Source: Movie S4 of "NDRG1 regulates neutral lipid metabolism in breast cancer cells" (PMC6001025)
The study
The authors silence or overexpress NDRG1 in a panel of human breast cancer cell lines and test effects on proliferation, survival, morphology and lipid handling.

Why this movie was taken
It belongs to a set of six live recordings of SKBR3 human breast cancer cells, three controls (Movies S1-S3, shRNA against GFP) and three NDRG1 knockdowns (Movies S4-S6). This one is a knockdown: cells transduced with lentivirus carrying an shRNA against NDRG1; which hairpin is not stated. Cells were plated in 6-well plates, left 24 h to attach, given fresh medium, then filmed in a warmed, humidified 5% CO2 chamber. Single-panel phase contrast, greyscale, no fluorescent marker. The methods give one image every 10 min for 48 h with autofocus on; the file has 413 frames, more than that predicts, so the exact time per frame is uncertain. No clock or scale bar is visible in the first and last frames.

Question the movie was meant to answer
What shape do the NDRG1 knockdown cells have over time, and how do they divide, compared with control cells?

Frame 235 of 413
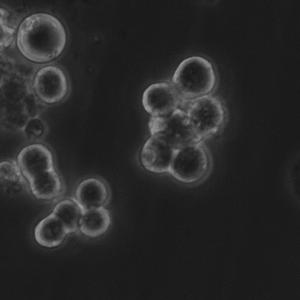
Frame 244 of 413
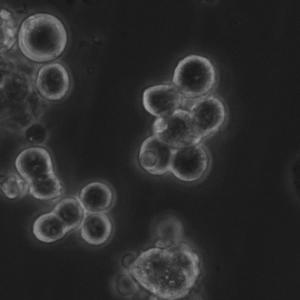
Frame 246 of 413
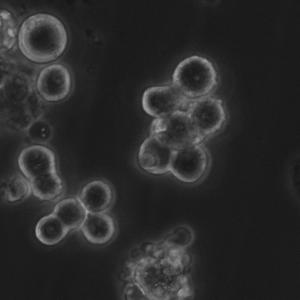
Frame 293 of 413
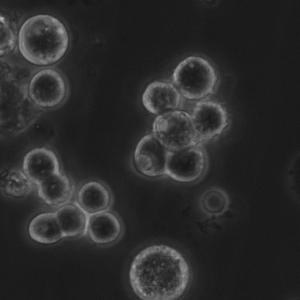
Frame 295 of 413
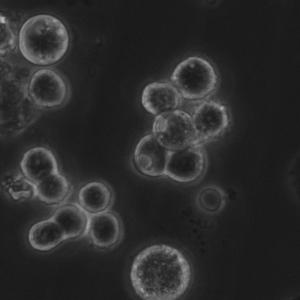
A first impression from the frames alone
One cluster cell vanishes into its neighbour without leaving a corpse. Frames: seven cells are distinct until about 222. The outer left cell is then drawn against the central cell, their boundary is lost by about 234, and a bright crescent stays on that side until about 320. Six outlines remain to the end and the central cell becomes the largest and most granular member. Inference: live engulfment, fusion or lasting overlap. A slowly fading crescent suits an engulfed cell being digested, or a stacked cell changing height. Established (as cited in the notes): entosis usually uses cadherins, and SKBR3 reportedly lacks E- and N-cadherin, so a cell-in-cell event here would need another adhesion system.

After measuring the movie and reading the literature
One cancer cell disappears onto its neighbour
In one clump of seven round breast cancer cells, one live cell is pulled onto or into its neighbour over about ten frames and is never seen separately again, but the pictures cannot show whether it was swallowed, fused or simply lay above or below.

The deciding tests, depth and membrane or nuclear labels, do not exist for this film. What is seen is a single event: 1 of 7 cells, in 1 of 3 knockdown movies, stops being visible as a separate cell.

The clump holds seven members from about frame 30 to 222. The central cell then loses its bright rim, and the outer-left cell moves onto it. At 227-229 the pair looks like one long body; by 232-234 only a bright cap marks the outer cell. Six outlines remain to the end, with no burst or escape seen. Both cells were separate at frame 1. Stage jumps move the whole field and do not explain the loss.

The crescent peaks at 238 and weakens to about two-thirds of that contrast by 308, unevenly and back to near its starting value. A dark round body lies inside a continuous outline meanwhile. One cell inside another, or one on top of another, could look like this.

Size tests disagree. Constant-volume merging predicts 1243 square pixels. The joint body covers 909-1019 at 250-294, and the clump footprint drops by about 1,000 pixels, which suit a pile. But another fit gave 1278 at 242, and the later body covers 1360-1638. That late growth is not decisive either: a neighbour grew from 531 to 889 without gaining a cell.

Comparisons warn against reading nested rings as uptake. One overlapping group in the lower left separated into four cells. Of two nested rings followed in S5, one opened and one stayed closed. No clear repeat appeared in sampled frames of five other movies.

I therefore favour lasting overlap (about 60%), then a cell-in-cell event (25%), then fusion (10%). Against overlap, the pair never separates in about 180 frames, perhaps 21-30 h. Published entosis has a similar time scale. Mechanism, adhesion and any link to NDRG1 are untested; the control cells are mostly flat, so their lack of such events shows little.

Fig. 3d prints this clump with seven cells at 24 h and six at 48 h, by eye, without comment. The text passages read do not discuss it. The nearest paper opened, on entosis in attached MCF7 cells, shows the process with a resolved vacuole. If uptake were proved here, only the cell line and knockdown would be new.

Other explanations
1. Cell-in-cell (entosis-like), about 25%. For: a live rounded cell is drawn in over about 10 frames; a dark round body with a side crescent lies inside a continuous outline at 242-308; no corpse or escape seen. Against: no closed vacuole resolved; joint area at 250-294 is too small for enclosed spheres of constant volume; the body then enlarges instead of shrinking; the crescent ends near its starting contrast. An inner-body diameter could not be measured (a check fit saturated).
2. Fusion, about 10%. For: no visible wall at 227-229; late area is above the merged prediction. Against: nested contours persist for about 70 frames. The size argument is weak: the top-left neighbour went from 531 to 889 px2 between 333 and 413 without gaining a cell. Nuclei could not be counted.
3. Overlap first, then uptake or fusion near 310, when texture changes abruptly: inside the shares above.
4. Death, drift out of view or splice, under 5%. Against: followed frame by frame at 214-249 with no burst; jumps are whole-field. The small ring seen from about 271 lies near a large granular cell that entered at 244.

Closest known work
Nearest: PMC5624876 (passages read), time-lapse of entosis in attached MCF7 breast cancer cells; stages about 1, 7, 3, 3 and >24 h; 9 of 13 inner cells degraded, 4 released. Same: uptake of a like cell, similar time scale. Differs: vacuole shown, other line. Left as new, only if this were uptake: one event in an NDRG1-depleted SKBR3 clump.
PMC5505699 (passages read): de-adhesion and rounding after Cdc42 depletion promote entosis in adherent culture. Differs: mitotic inner cells, other gene.
PMC10787830 (passages read): Rnd3 knockdown entosis in liver cancer cells, independent of E-cadherin; degradation about 10 h.
PMC3409234 (passages read): LIP-driven live engulfment in MDA-MB-468 cells.
PMC10907354 (passages read): review; cells lacking E-cadherin, P-cadherin or alpha-catenin did not form these structures.
PMC10095369, PMC10418304 (not opened): entotic figures in breast tumours.
No paper on NDRG1 or SKBR3 with cell-in-cell or fusion appeared in seven searches.

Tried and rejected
Inner-body ring fit saturated at its 33 px limit and was discarded; the same call gave one clearly failed joint-body value (706 at 278). Areas were repeated on raw and contrast-normalised images with shifted seeds; the two image types agree, seed ranges are wide late on. Late enlargement rejected as proof of merging, because a neighbour grew from 531 to 889 px2. Nested rings rejected as proof of engulfment after S5. Stage jumps and repeated frames rejected as causes. Re-merging of daughters born in the film rejected; an earlier division before frame 1 cannot be excluded. Footprint after about 360 not used, because a small ring touches the clump.

